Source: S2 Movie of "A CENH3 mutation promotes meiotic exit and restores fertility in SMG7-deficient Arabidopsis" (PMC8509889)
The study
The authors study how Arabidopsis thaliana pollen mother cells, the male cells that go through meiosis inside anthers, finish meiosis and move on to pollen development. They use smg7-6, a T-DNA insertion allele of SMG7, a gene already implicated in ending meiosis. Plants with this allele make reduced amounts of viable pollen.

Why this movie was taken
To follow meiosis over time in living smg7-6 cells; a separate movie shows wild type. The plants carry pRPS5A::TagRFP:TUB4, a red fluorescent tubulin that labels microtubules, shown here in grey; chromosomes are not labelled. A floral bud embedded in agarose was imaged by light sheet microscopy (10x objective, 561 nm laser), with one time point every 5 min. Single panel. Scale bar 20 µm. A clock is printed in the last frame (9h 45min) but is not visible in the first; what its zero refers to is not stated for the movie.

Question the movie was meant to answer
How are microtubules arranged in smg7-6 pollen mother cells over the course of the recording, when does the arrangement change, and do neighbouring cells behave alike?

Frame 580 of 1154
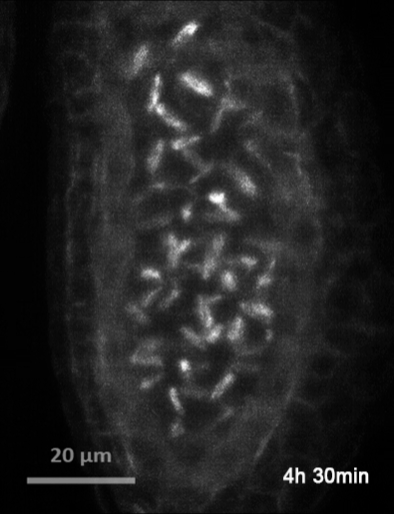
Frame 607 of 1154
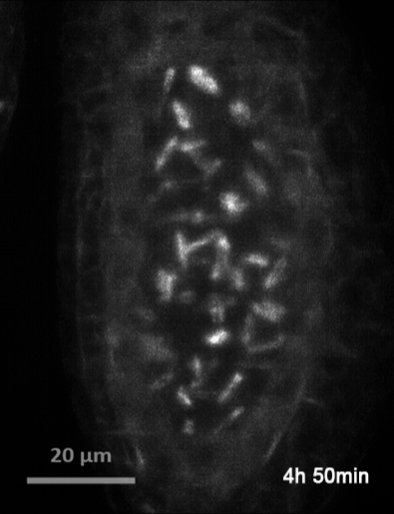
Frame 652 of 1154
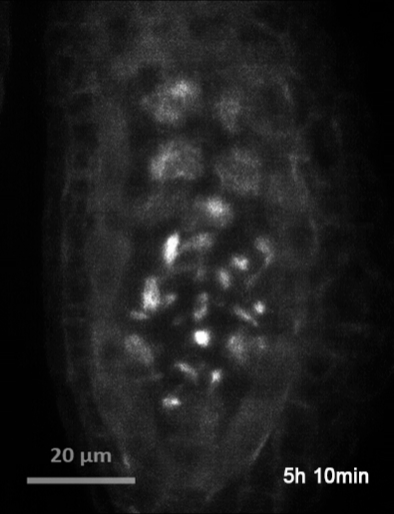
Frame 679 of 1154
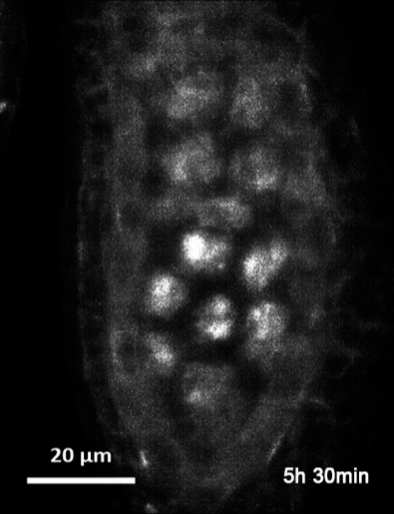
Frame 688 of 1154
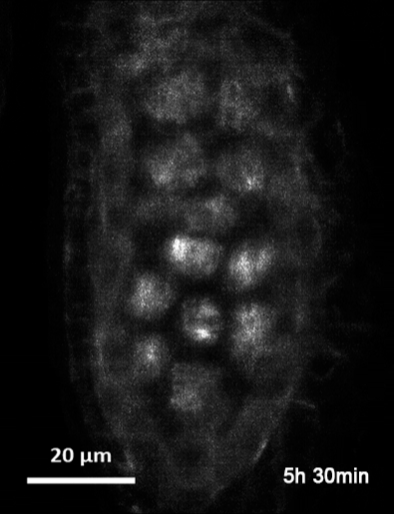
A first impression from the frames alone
Within a cell, one spindle brightens and compacts while its companions fade before exit. Seen: at 4h 40min these cells hold several arrays of similar brightness. By 5h 00-5h 10min each has one very bright compact array, and companions are thin or dim; in the bent chain the left spindle gains as the right arm is lost. After exit (679-688) the brightest lobe of the upper-middle cell lies on the same side as its dominant spindle. The display setting appears unchanged over 591-652. Inference: spindles in undivided cytoplasm may compete for a shared tubulin pool, or neighbouring spindles and their chromosomes may merge. Three cells turning a spindle end-on at the same time is less likely but not excluded.

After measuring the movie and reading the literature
Extra spindles may merge in three cells
In 3 of 6 closely viewed mutant plant cells that keep building spindles after meiosis, two neighbouring spindles appear to close up into one bright spindle, but depth and chromosomes were not recorded, so a real merger is not proven.

First, the limits. A real merger of spindles needs depth and labelled chromosomes, and the movie has neither. The in-plane substitute, constant total signal while spindles join, failed in 2 of 3 cells. Merging is therefore the leading reading, at about 0.5, not a demonstrated event.

Smg7-6 pollen mother cells build several spindles again after meiosis II in one shared cytoplasm. The first reader saw one spindle in each of three cells brighten late in round three while companions fade, and proposed tubulin competition or merging.

Brightening is confirmed in 3 of 3 cells: tissue-normalised signal rises 1.4-1.7 fold from 545-581 to 617-643, with an unchanged display over 535-671. Brightness at 679-688 follows a display change. Fading is clear in 1 of 3. The lower-middle companion falls as the dominant rises (r -0.78); in the left-hand cell companions stay level, and in the upper-middle cell they fall only at 653.

In these three cells, of six viewed closely, two arrays become a V and then one bar between 581 and 625, when the signal rises. The lower-middle bar then keeps a steady signal while rounding, which could be end-on turning. This cell has one large array in round four.

Several observations go the other way. In the top cell touching arrays part again; in the second cell a touching V stays dim. A meiosis II V never closes. The left-hand cell has several thin arrays again in round four, and the lower-middle cell has two lobes after exit. The upper-middle and left-hand arrays keep gaining signal until 653, and the left-hand box already held most of both parents, so joining alone does not explain those rises. The bud rocks between time points, so overlap, tilt or focus stays a strong rival (about 0.3). Competition is weakened (about 0.08), not excluded.

S3 shows unequal arrays, often from assembly, but no V-to-bar change was established. Wild-type meiosis II pairs were not seen to join, although wild type has no post-meiotic rounds for comparison.

The paper reports cycles, durations and unequal chromatin; Fig 3A shows unequal arrays without comment, and Figs 2, 5 and S4 show mostly separate spindles. Fused meiosis II spindles are known in Arabidopsis jas (PMC12589714). What is left as new is the possible joining in post-meiotic smg7-6 rounds, seen here in three cells of one movie. Full z-stacks with labelled chromosomes, and a blind count of contacts that join or part, would decide it.

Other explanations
1. Overlap, tilt or focus, about 0.3. For: bud rocks, weak depth resolution, in-plane totals rise in 2 of 3 cells, touching arrays separate again in the top cell, late rounding in the lower-middle cell looks end-on. Against: the angle closes over successive time points and the result lasts until exit.
2. Growth or unequal size of one array without joining (for example unequal chromosome share), about 0.12. For: totals rise; S3 arrays are unequal from assembly. Against: V-to-bar forms.
3. Competition for a shared tubulin pool, about 0.08. For: lower-middle mirror loss, r -0.78. Against: no mirror loss before 653 in the other 2 of 3 cells. The lower-middle loss occurs while arrays touch, so joining could also give it. In-plane data weaken but cannot exclude competition.
4. Display scaling: excluded for 535-671; it does exaggerate 679-688. Clipping limits peak values.

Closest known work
Nearest opened: PMC12589714 (passages). In Arabidopsis jas male meiocytes, actin invades the middle zone and meiosis II spindles are close or 'fused'; inhibiting actin partly restores separation. Same: spindles joining in undivided male meiocyte cytoplasm. Differs: jas, meiosis II, two spindles. What is left as new: the possible joining in post-meiotic rounds of smg7-6, followed live.
PMC13284301 (passages): SMG7-eIF4A in meiotic bodies; nothing on merging in what was read.
Not opened: PMC3046594 (jason parallel/fused spindles; unavailable); PMC2581889 (AtPS1 parallel spindles; search opening only); PMC4752240 (TDM1 and number of divisions; search opening only).

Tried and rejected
Automatic watershed cells were unusable; hand ellipses used instead. Component 'top share' jumped whenever arrays touched. Fixed hand boxes with three background cuts replaced it; they were drawn after looking and can gain signal when a bar moves in, while the left-hand box holds most of both parents from the start, so its rise is not explained by joining alone. First drift estimate on flanks gave zero and was discarded (a check against 12). No blind count of contacts that join against contacts that part was made; six cells (upper-middle, left-hand, lower-middle, top, second, lower-right) were viewed in registered close-up, the other six were not. The reader's competition reading was tested only in-plane.

